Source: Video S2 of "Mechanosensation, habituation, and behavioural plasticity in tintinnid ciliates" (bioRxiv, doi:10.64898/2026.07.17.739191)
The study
The authors collect two kinds of tintinnid, single-celled marine plankton, from coastal water at Teignmouth, UK. They film single cells at high speed to measure how the cilia beat, how the cells swim and how they respond to mechanical stimuli.

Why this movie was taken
It is part of the basic description of unstimulated cells. It shows one wild-collected Stenosemella sp. cell that had settled on the bottom of an imaging dish; no touch or vibration is applied. The cell lives in a dark, vase-like shell (lorica) covered in particles. A band of long compound cilia (membranelles, about 33 µm) sticks out of the lorica opening at the front (anterior) end. Single panel, bright-field, inverted microscope, no fluorescent marker. Debris particles in the water serve as flow tracers. Recorded at 800 frames per second, played at 80 (ten times slower); the printed clock runs from 0.000 to 2.499 s. Scale bar 50 µm. The file may contain repeated frames.

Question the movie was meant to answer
How do the cilia beat over time, how does the surrounding water move, and are the two related?

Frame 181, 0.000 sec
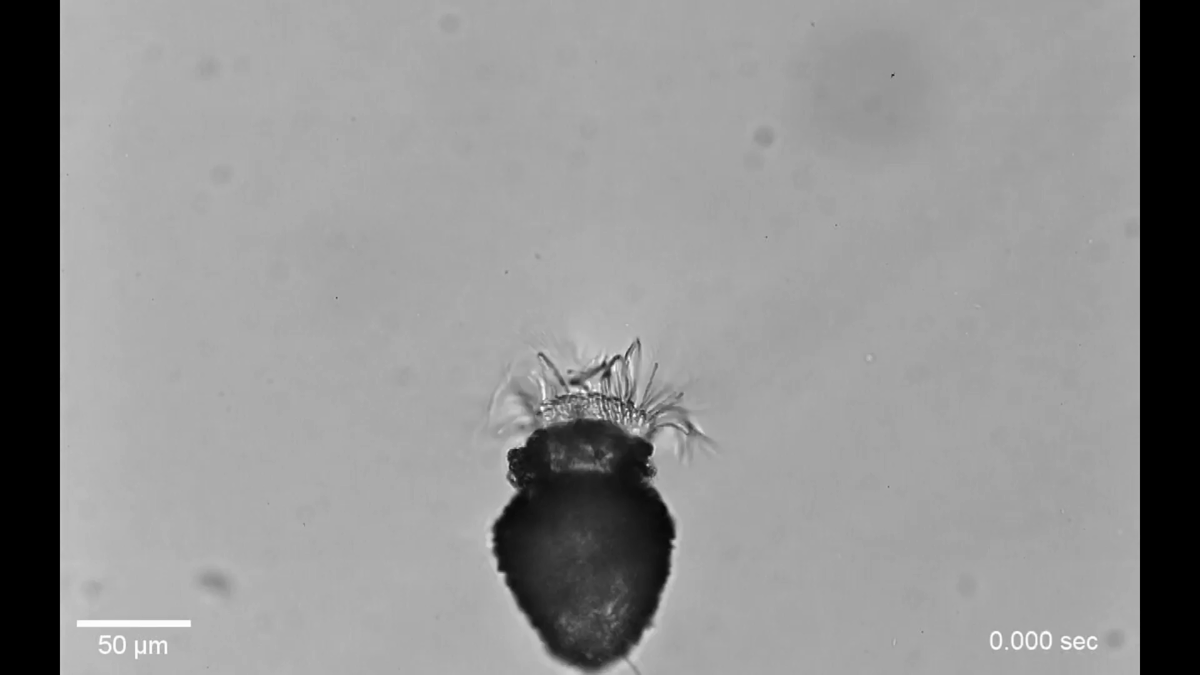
This Stenosemella is a single ciliate living inside a particle-covered lorica about 80 µm wide, with only its feeding and swimming apparatus exposed to the water. That apparatus is a ring of membranelles around the anterior end. Each membranelle is a compound organelle in which many cilia beat as one blade, powered by axonemal dynein. In other tintinnids, neighbouring membranelles beat slightly out of phase, sending metachronal waves around the ring. The resulting current propels a free cell, but in a cell held in place it draws water and food toward the mouth. Tintinnids can also pull the whole cell back into the lorica by contracting a stalk, which the opaque wall would hide here. The movie asks whether beating is continuous or changes over time, and whether the tracer particles move with it.

The cell is now extended and open, with its membranelle bases forming a striated band just beyond the lorica collar. Some membranelles stand upright or lean across the mouth region, while those at the flanks splay outward and curve back beside the collar. Different postures around the ring, and blurred blades at its edges even at this frame rate, suggest active, out-of-phase beating. One frame cannot establish beat frequency, wave direction or flow.

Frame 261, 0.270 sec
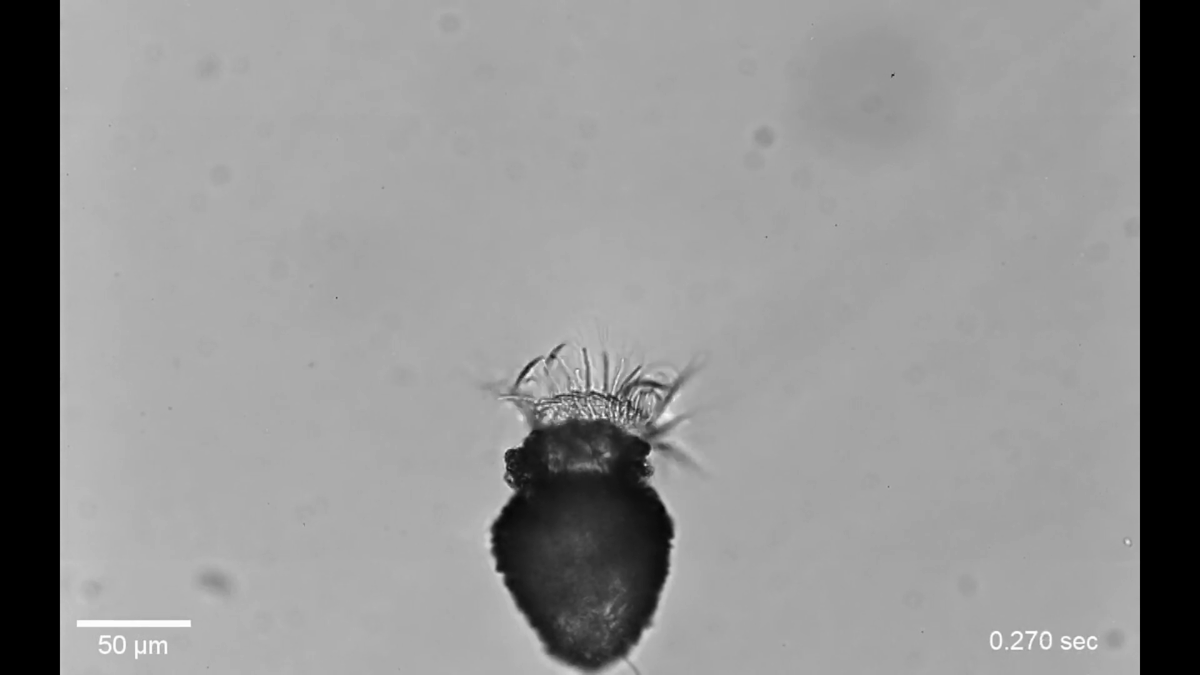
The Stenosemella beats its whole membranelle ring in a regular cycle of about 32 Hz and is already pumping water. The crossed, folded blades over the mouth region open into an evenly graded fan of curved blades by 0.270 s, while the flank blades swing between backward-curled and outward-swept positions. Within single beats (0 to 0.014 s, and again 0.028 to 0.049 s), the most bent blades shift from the flank that curls back beside the collar, across the mouth, to the opposite flank. This is a metachronal wave: each membranelle's dynein-driven bend comes slightly after its neighbour's.

The membranelle bases stay beyond the collar, so the cell has not withdrawn, and the lorica sways by only about 1 µm, so the ring pumps past a held cell. Tracers ahead of the mouth move in at about 260 µm/s on average, and tracers beside both flanks leave outward and backward at about 120-160 µm/s. This is the circulation expected of a feeding current, although capture is not seen.

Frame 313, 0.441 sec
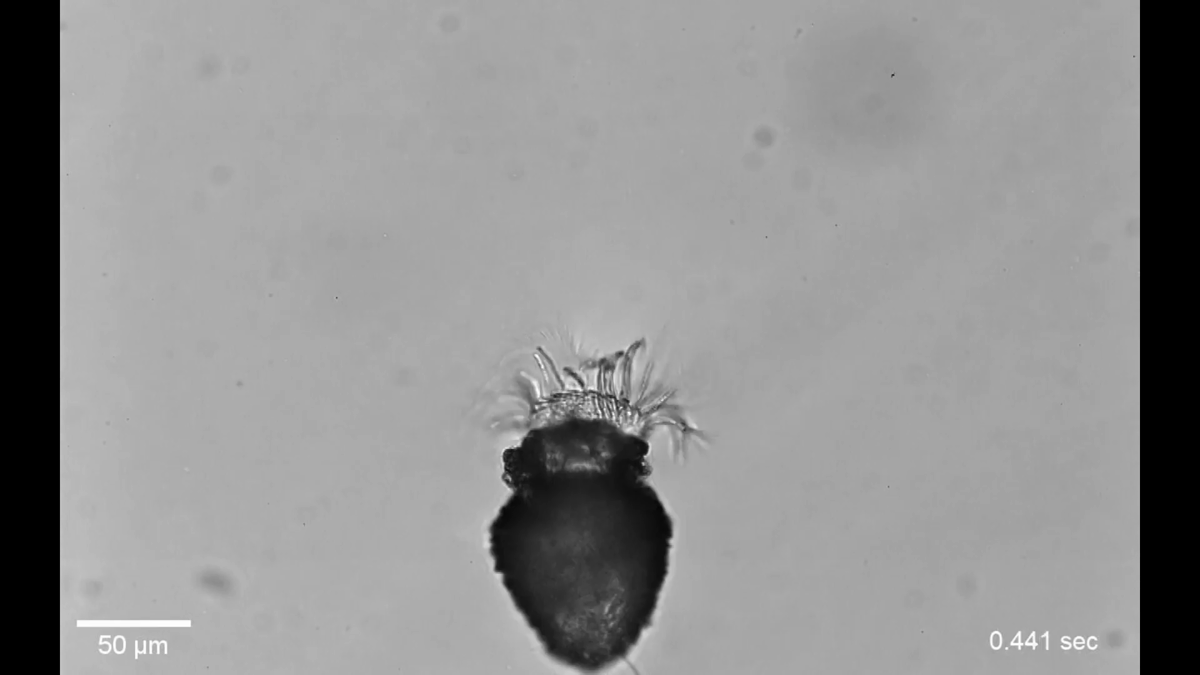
The Stenosemella keeps beating without pause, and its rhythm stays at 31-32 Hz. The whole ring takes almost the same posture at 0.321, 0.351 and 0.415 s, which are one and two beats apart. In views less than 10 ms apart, the sharply bent blades advance across the mouth while their neighbours stay graded in posture, so the metachronal wave keeps its direction from beat to beat.

The cell stays extended and its lorica held. Tracers ahead of the mouth keep approaching at about 170 µm/s, and those beside the flanks keep leaving at about 100-150 µm/s, with higher speeds closer to the ring. A steady rhythm therefore goes with a steady feeding current.

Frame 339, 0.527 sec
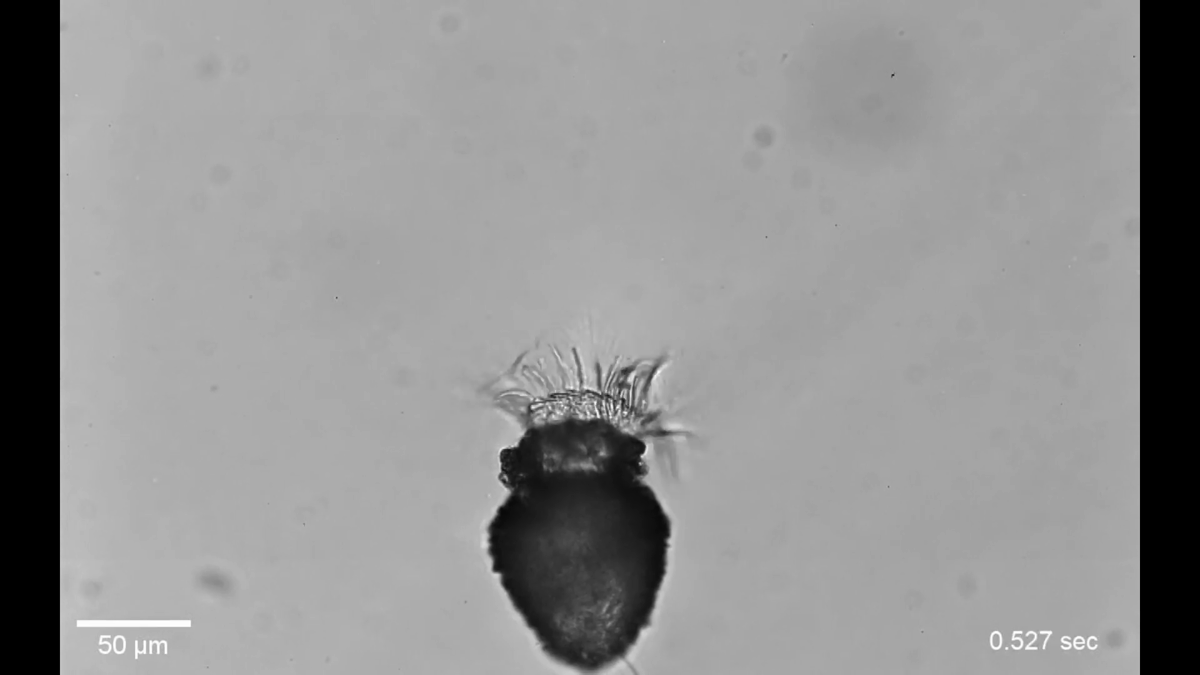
The Stenosemella keeps its ring beating continuously at about 31 Hz. The posture with blades folded across one side of the mouth is almost identical at 0.482 and 0.515 s, one beat apart, and the crowded opposite side recurs at 0.465 and 0.527 s, as expected after two beats. The very different postures at 0.465 and 0.482 s argue against twice that rate. Placed in beat order, the most bent blades again shift from the flank that curls back beside the collar, across the mouth, to the other flank.

The ring pulls water in from the front and pushes it out at both sides. Tracers ahead of the mouth approach at about 240 µm/s, and one level with the ring, about 150 µm away, drifts outward near 130 µm/s, typical of the tracers beside both flanks. Speeds vary with position, as expected for a current driven from one small ring.

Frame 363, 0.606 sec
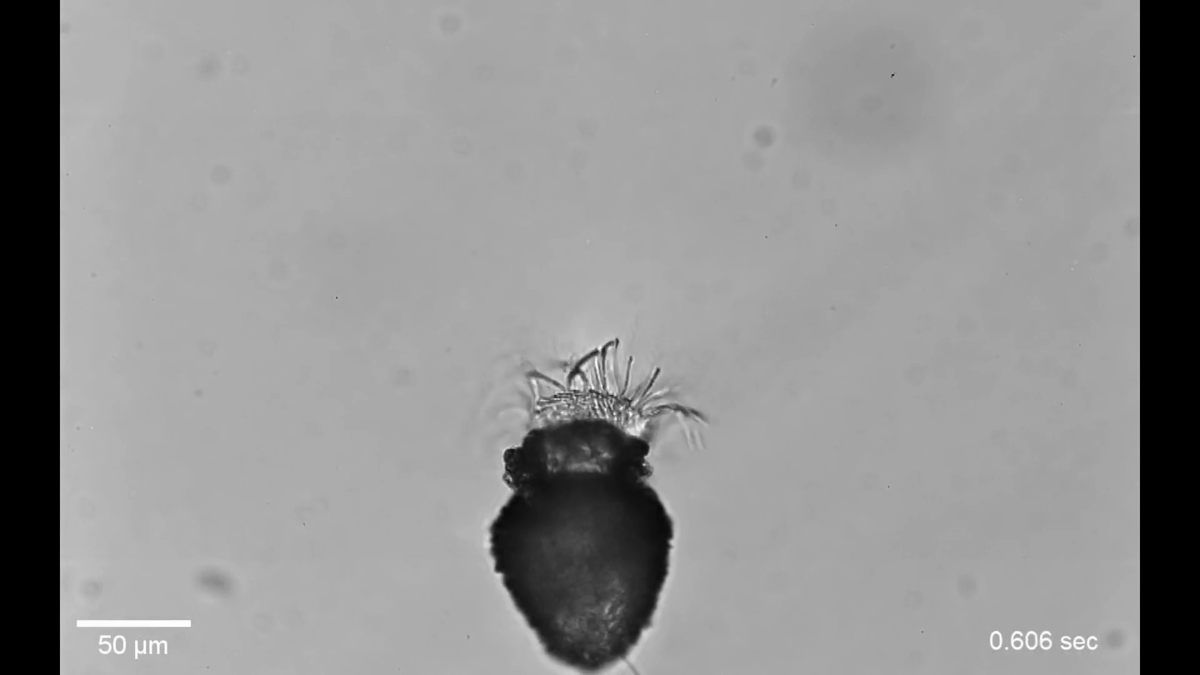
The Stenosemella keeps its membranelles beating steadily at about 31-32 Hz. The ring returns to roughly similar postures at 0.541 and 0.606 s, and at 0.527 and 0.594 s, each slightly more than two beats apart.

Arranged by phase within one beat, the most folded blades shift steadily from the flank that curls back beside the collar, across the mouth, to the opposite flank. The bend pattern crosses the visible arc at roughly 1-1.5 mm/s. Because neighbours act in sequence, some blades are probably always in their power stroke, which would smooth the current.

The outlying tracer drifts about 7 µm farther outward, near 90 µm/s, in step with other tracers beside both flanks (about 90-100 µm/s), while those ahead of the mouth come in at about 250 µm/s. The cell draws water from the front and expels it sideways, and shows no withdrawal or pause.

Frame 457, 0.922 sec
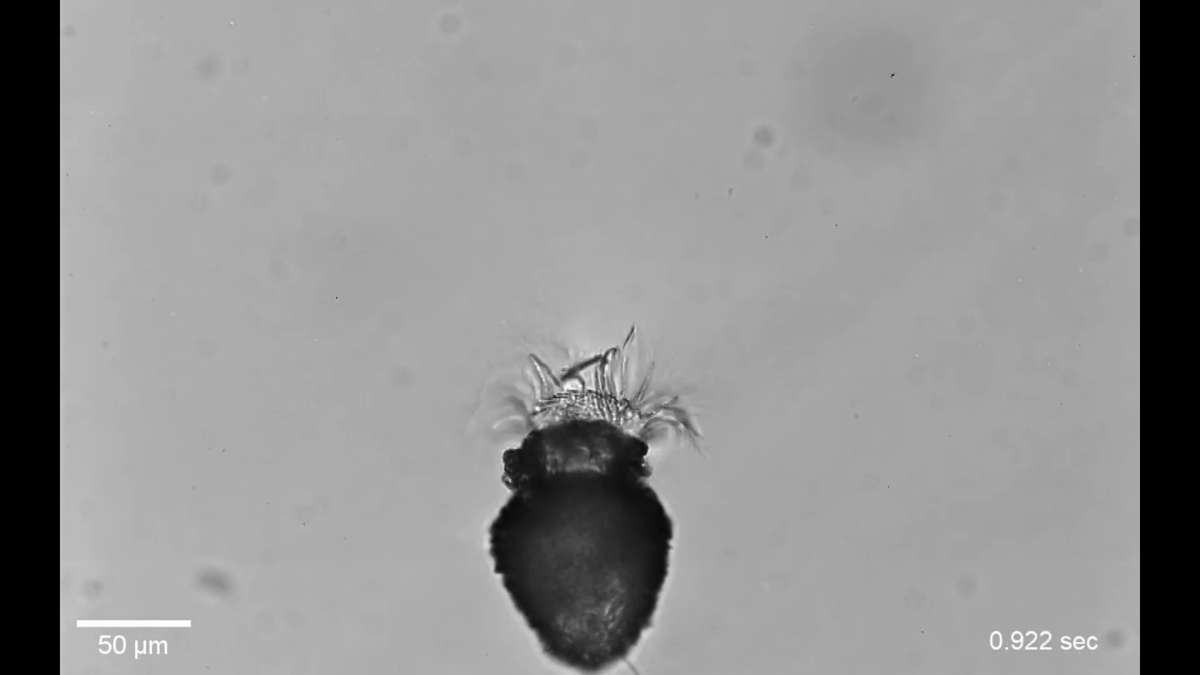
The Stenosemella holds its beat at a constant rate of about 31 Hz. Its whole ring returns to almost the same posture at 0.708 and 0.869 s, and to another at 0.761 and 0.922 s. Both gaps are 0.161 s, or five beats. Placed by phase within that beat, the folded blades again progress from the flank curling back beside the collar, across the mouth, to the opposite flank.

This phase-keeping suggests that neighbouring membranelles stay tightly coupled, probably through the water and their basal connections. In other ciliates, calcium entry changes or arrests beating; nothing here suggests such a switch, and the cell remains extended in its held lorica.

The feeding current is as steady as the beat. Tracers ahead of the mouth approach at about 240 µm/s on average, faster near the ring, and tracers beside both flanks leave at about 140-160 µm/s. Averaged over the cell's surroundings, flow strength hardly changes during this interval.

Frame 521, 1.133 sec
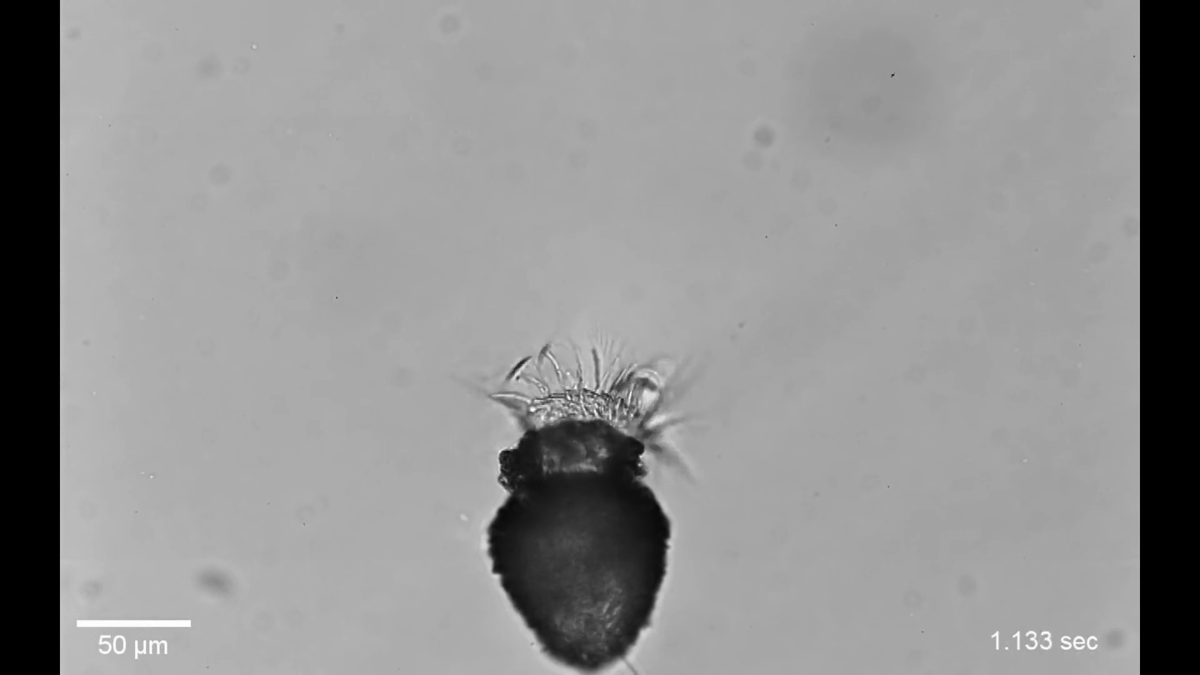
The Stenosemella keeps pumping: its ring draws water toward the mouth from the front, then drives it outward and back along the lorica. One tracer approaches at about 250 µm/s, then by 1.133 s has curved outward beyond the blade tips at roughly 300-350 µm/s. On the opposite flank, a single speck sweeps from beside the ring to alongside the lorica wall at about 400 µm/s. For a held cell, this probably keeps bringing fresh water within reach of the mouth.

The dynein-driven rhythm remains near 31 Hz: the ring nearly repeats its posture two beats apart at 1.069 and 1.133 s, and phase order preserves the wave direction. Because viscosity dominates at this scale, flow should track the blades almost instantly, so any stroke-by-stroke pulse would have to appear within single beats.

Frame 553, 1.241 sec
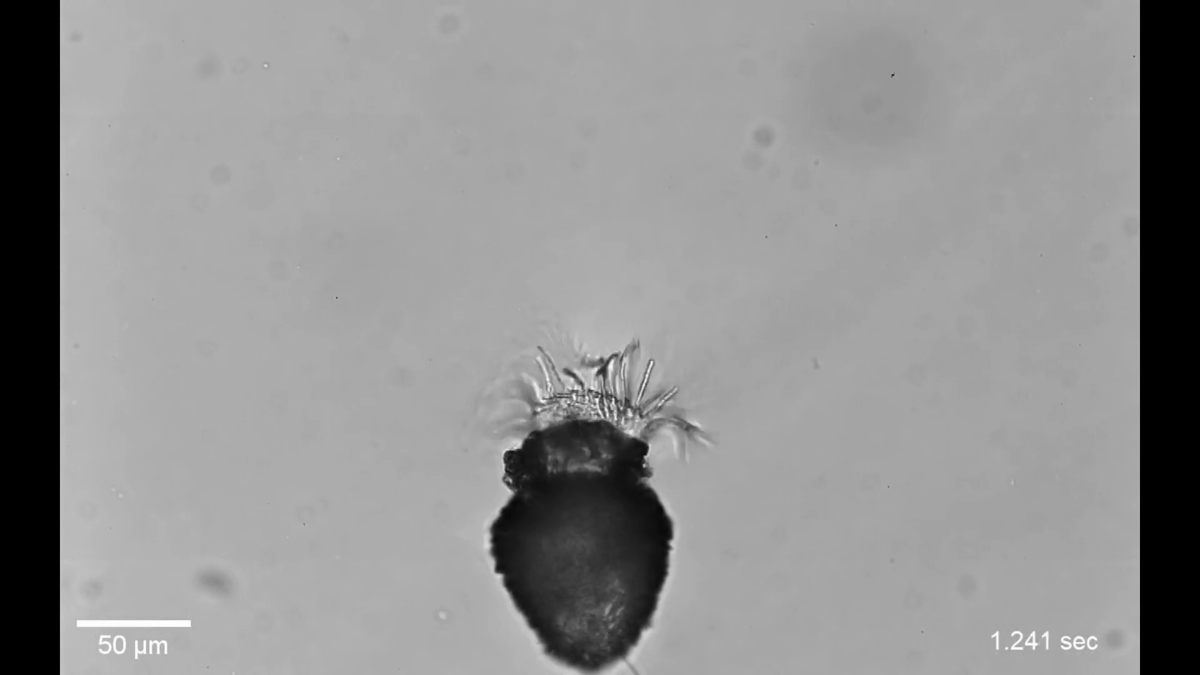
The Stenosemella is driving a nearly steady jet down each side of its lorica, even though each membranelle swings back and forth about 31 times a second. The tracer beyond the blade tips continues outward and backward at about 350 µm/s. The speck beside the lorica wall slides toward the posterior end at about 410 µm/s. Both hold their pace across more than three beats. When the tracers followed so far are sorted by beat phase, speeds 35 µm or more from the ring vary by no more than about 15% within a beat; pulses closer to the blades cannot be judged.

The metachronal wave probably explains this evenness, because blades at different stages take turns pushing. At 1.133 and again at 1.229 s, blades fold at both flanks while those between stand more upright, so about one wavelength, near 50-55 µm in projection, spans the visible ring. Multiplied by the beat rate, that gives a wave speed of about 1.6-1.7 mm/s. Phase order again keeps the same direction.

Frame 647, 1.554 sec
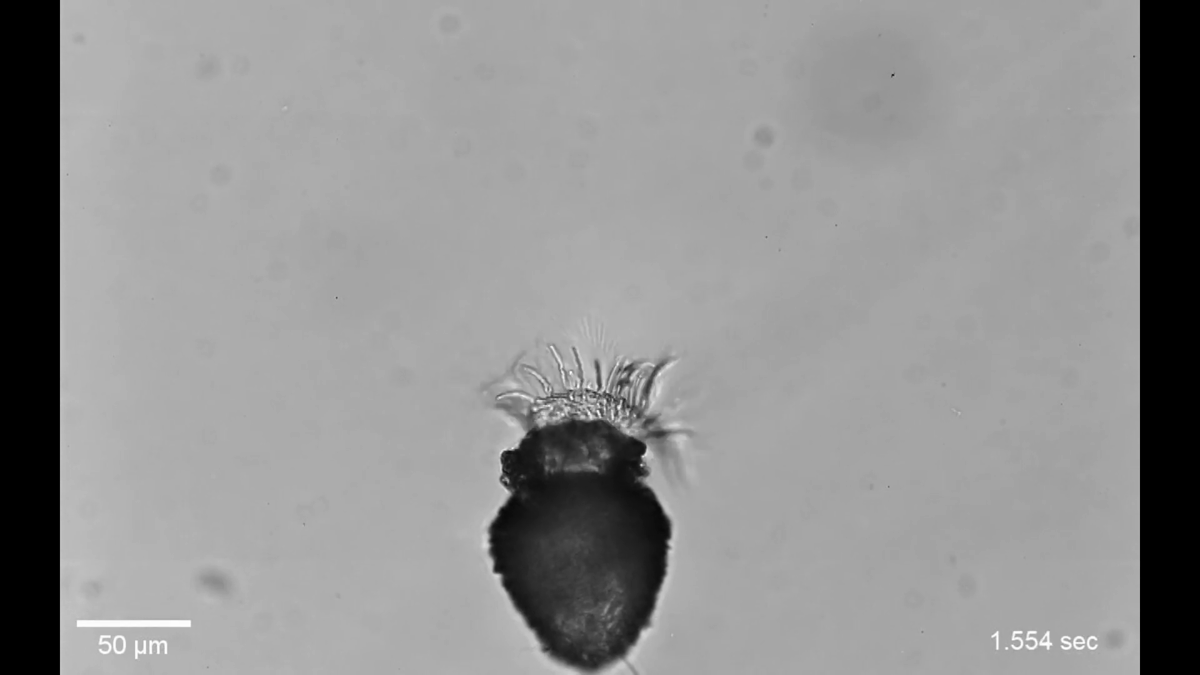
The Stenosemella keeps a fixed rhythm over this interval, with no pause, reversal or withdrawal. Its ring is in almost the same posture at 1.292 and 1.453 s, another 0.161 s recurrence like those before 0.922 s, so five beats again give about 31 Hz. The postures at 1.241 and 1.501 s also nearly match, as expected after eight beats. In phase order, the folded blades still progress from the flank curling back beside the collar, across the mouth, to the opposite flank.

Because the wave runs around the ring while water leaves outward and backward, the power strokes are probably directed across the wave (diaplectic metachrony), although single strokes are not resolved.

One tracer, if correctly re-identified, went about 65 µm farther outward, averaging near 210 µm/s against 350 earlier. With beating unchanged, this probably reflects weaker flow farther from the ring. The lorica shifts only about 1 µm, so the cell remains a held pump.

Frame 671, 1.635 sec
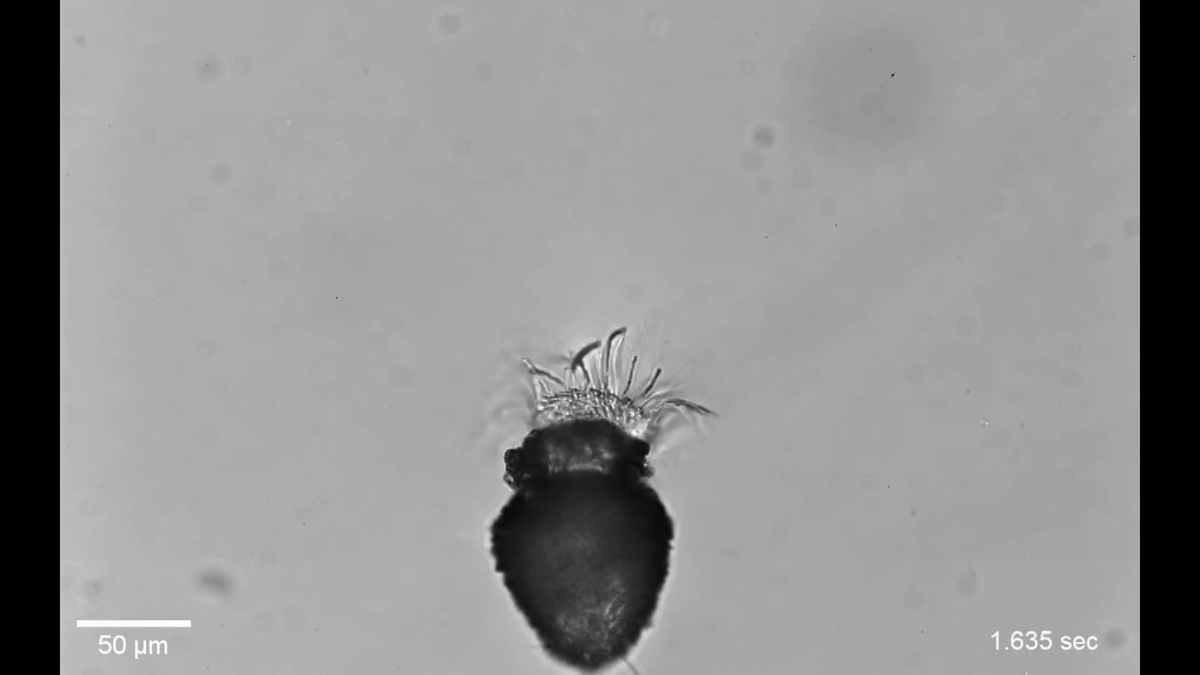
The Stenosemella keeps its membranelles in the same travelling rhythm, and closely spaced views now make the wave direction firmer. Folded blades gathered toward the flank that curls back beside the collar at 1.593 s give way, about a third of a beat later, to folding past the middle of the mouth on the opposite side. At 1.635 s the fold lies slightly short of its 1.605 s position, as expected just under one beat later at about 31 Hz. Folding at both sides at 1.584 s, roughly 47 µm apart, again puts about one wavelength across the visible ring.

The bright outlying tracer, if the same particle, now moves outward at about 170 µm/s, continuing its slowing, while beating stays steady. This supports flow weakening with distance, as viscous drag spreads momentum into surrounding water. Another speck about 180 µm away, ahead and to one side, appears to approach at roughly 70 µm/s, fitting slow inflow. The cell remains extended; its lorica shifts only 1-2 µm.

